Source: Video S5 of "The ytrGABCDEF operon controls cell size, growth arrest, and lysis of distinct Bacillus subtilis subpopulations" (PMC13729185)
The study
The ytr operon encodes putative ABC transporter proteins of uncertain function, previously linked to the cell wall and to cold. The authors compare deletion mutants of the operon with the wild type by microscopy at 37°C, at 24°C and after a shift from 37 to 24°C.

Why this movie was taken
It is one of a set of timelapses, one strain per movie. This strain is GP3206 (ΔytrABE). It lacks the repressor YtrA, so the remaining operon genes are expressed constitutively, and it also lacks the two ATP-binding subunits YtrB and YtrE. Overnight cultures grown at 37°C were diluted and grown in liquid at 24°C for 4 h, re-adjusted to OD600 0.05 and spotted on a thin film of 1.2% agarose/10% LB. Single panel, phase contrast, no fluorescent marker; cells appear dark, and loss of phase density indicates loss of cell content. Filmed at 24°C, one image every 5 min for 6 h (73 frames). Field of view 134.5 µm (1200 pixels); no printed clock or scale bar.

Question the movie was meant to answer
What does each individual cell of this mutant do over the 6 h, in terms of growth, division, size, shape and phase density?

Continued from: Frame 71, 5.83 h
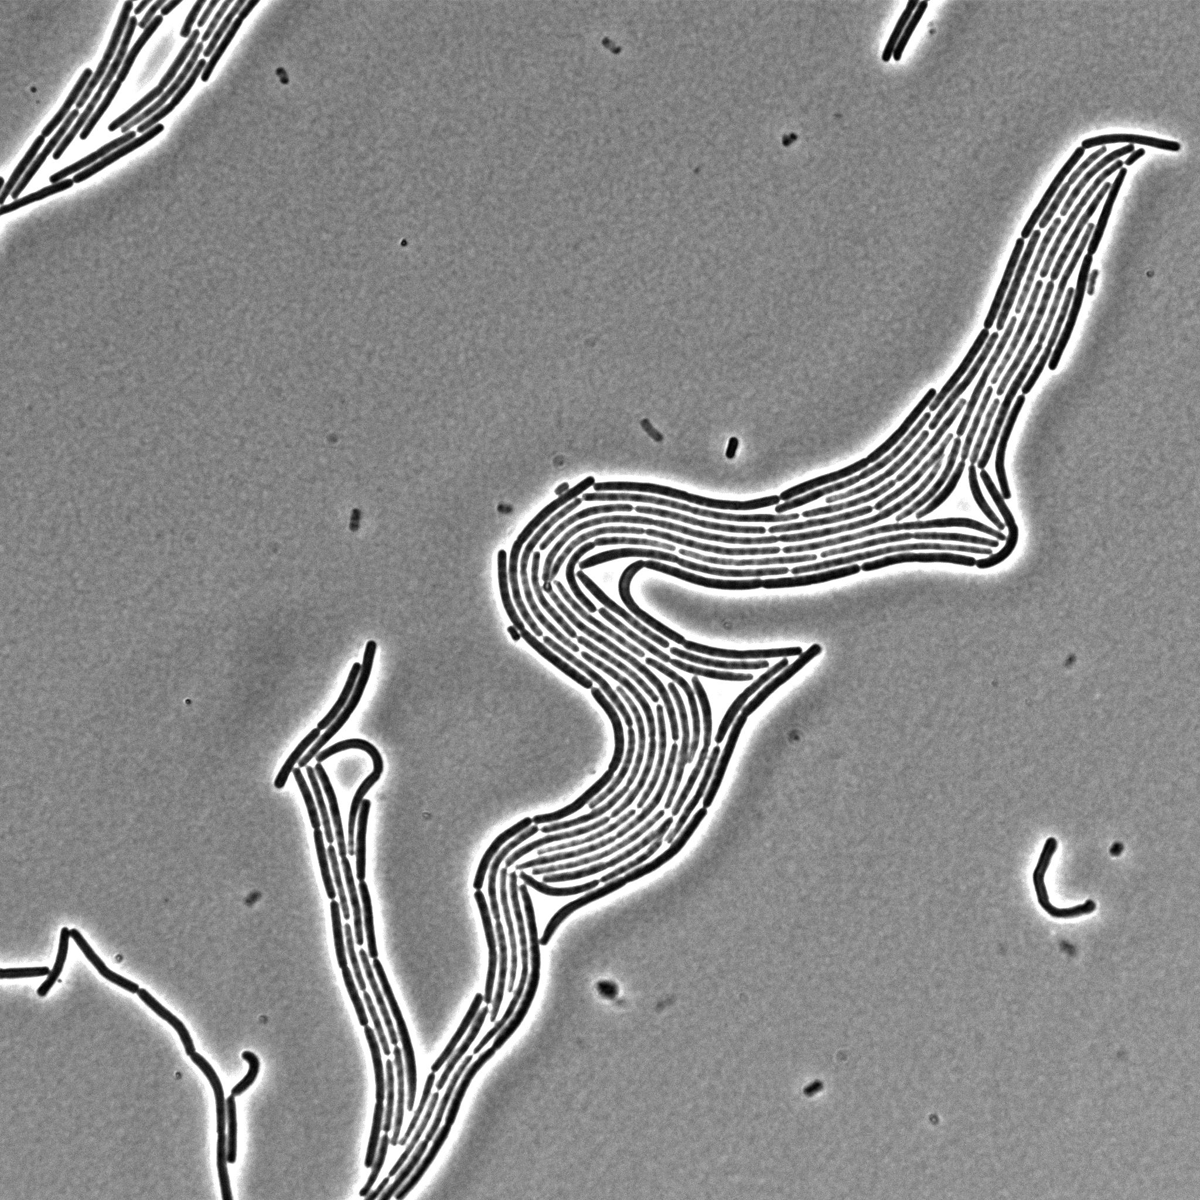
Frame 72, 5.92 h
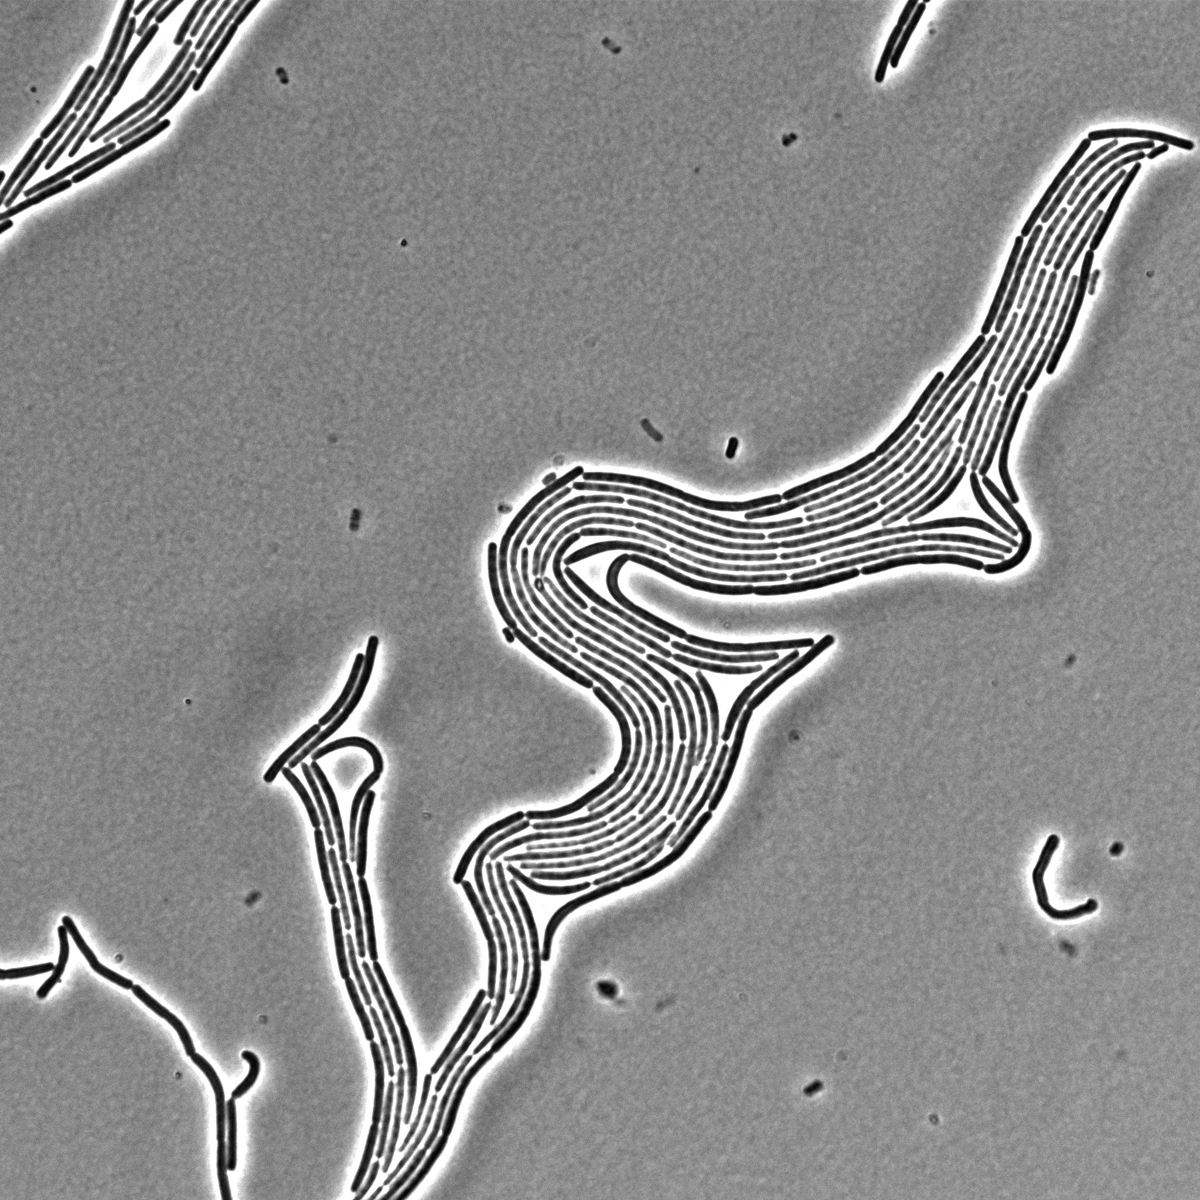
The growing cells stay in the same regime: elongation against neighbours and agarose loads the curved files until a junction folds. The newest site is the left flank above the lower arm, where two cells that met almost in line at 5.83 h are driven out about 2.5 µm into a sharp corner. The upper cell's pole now projects slightly past its partner, so this septum is hinging and probably starting to part. The inner-flank corner, upper shoulder, upper tip and curling lower-flank pole each advance another 1.5–2 µm, a steady rate. By contrast, the arc cell's small projection at the main crest barely increases, so that parting is not progressing fast.

The hooked group's lower end slides about 3 µm farther along the lineage with its loop intact, and the late-waking chain extends without a clear new break. The small dark ring inside the bend persists without changing, so it is not a rapid lysis. Growing cells keep their width and density; the dense and pale dormant rods at the bend are pushed along without growing.

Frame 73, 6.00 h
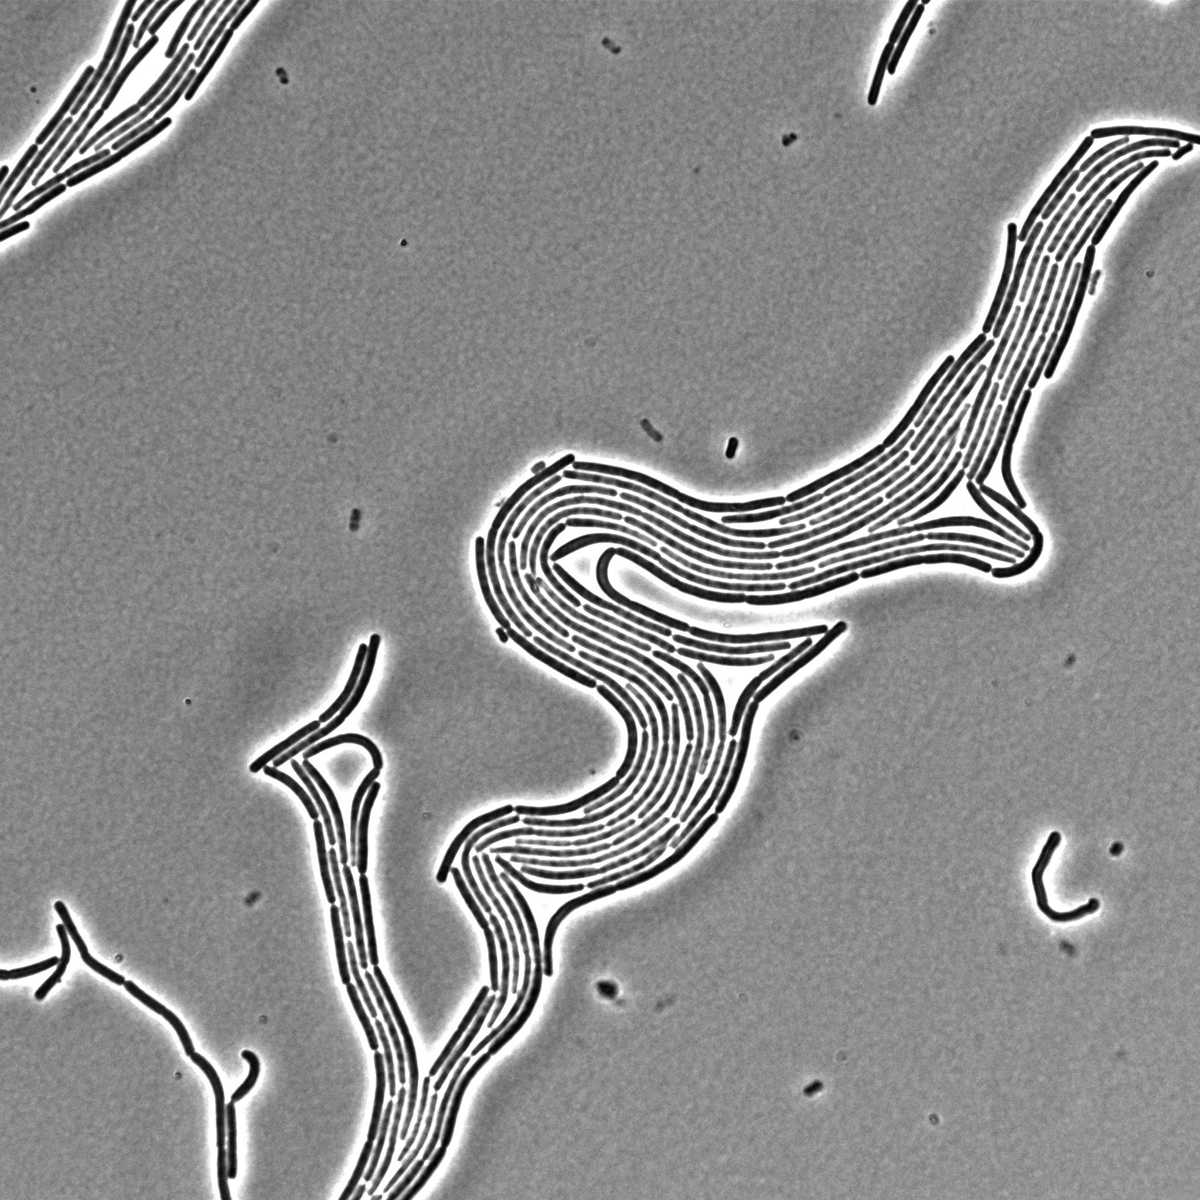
The growing cells convert one more interval of elongation into septal breaks. On the left flank, the upper cell's pole now projects about 1 µm past its partner, so the suspected parting is confirmed. On the outer side of the upper arm, a cell's pole swings outside the file it met end to end at 5.92 h, a new break. In the late-waking chain, the far corner's two poles now lie over 2 µm apart, confirming that septum. The main crest's parting still stalls. The hooked group's upper corner is driven out about 2 µm with its loop intact.

The ring inside the bend shrinks to a slanted overlap without spreading paleness, favouring tilted poles over lysis. The tip's dormant rod is carried without growing.

Over 6 h, then, the ΔytrABE cells that left lag elongated and kept their density without marked widening, and nearly all divided. The other dense rods, about two-thirds of those present at the start, never grew out. Five of these eleven paled, three while isolated and two as growing cells reached them. This movie alone cannot assign any of this to the mutation.

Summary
Growing *B. subtilis* cells insert wall along the cylinder, place septa, then split them to free daughters. At 0 h these ΔytrABE cells were a mixed population: one roughly 16 µm chain, mostly short dense rods and a few pale bodies. The chain doubled in 60–65 min, later 50–55 min. Its first junction parted at about 1.33 h and others followed, some within about one doubling of a visible constriction, one after nearly two. Two isolated rods were clearly elongating by 0.83 h; a third grew slowly from the first hour and caught up by 4.3 h; a bent rod accelerated gradually to 13–15 µm by 6 h without visible division. The other dense rods never grew out. Two isolated ones collapsed: each contracted by about a sixth within 5 min, probably losing turgor; one paled at once (1.92 h), the other over two hours later (2.33 h).

As the lineage packed into files, elongation against agarose and neighbours bent the cells. From about 4.6 h, compression alternately extended the lineage and folded it at junctions, many of which then parted. Growing cells showed no visible lysis and no marked widening.

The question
Mostly answered for individual cells. Five of 16 initially dense rods or chains grew, and all but the bent rod divided and separated; 0–2.33 h shows individual fates best. Eleven stayed short (about 1.5–3.5 µm). Of these, two collapsed and paled, one faded slowly while untouched, and two paled as growing cells reached them, where halo overlap is an alternative, although two others touched stayed dark.

In the wild-type movie of the same series, the dense rods, mostly 4–12 µm, had clearly lengthened by about 2 h, and only bodies already pale stayed behind; total length doubled in about 60–65 min, and junctions parted and files buckled too. So growth rate, buckling and separation look ordinary, while the many short arrested rods do not, with one field per strain. Individual tracking fails once files pack, and unconstricted septa are invisible.

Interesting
1. The arrested rods resemble the short, thin, non-growing "small cells" reported when the operon is wholly or partly overexpressed, which lyse only when it is incomplete, as in ΔytrABE (PMC13729164). Here they were short but no thinner than the growing chain. Whether the survivors are dormant or dead is unknown; propidium iodide, a membrane-potential dye and transfer to fresh rich medium would tell.

2. One rod contracted more than two hours before it paled. This suggests that ions or turgor can be lost while macromolecules stay inside, perhaps a membrane leak before wall failure. The contraction is clear; the mechanism is a guess. Membrane-potential dye with faster imaging could test it.

3. Junctions often parted after bending sharply, and their resistance varied: the main-crest parting stalled after 5.83 h. Mechanical load may finish what autolysins begin. I am moderately confident in the association, less in causation. Softer agarose, membrane dye and autolysin mutants such as *lytF* could test it.

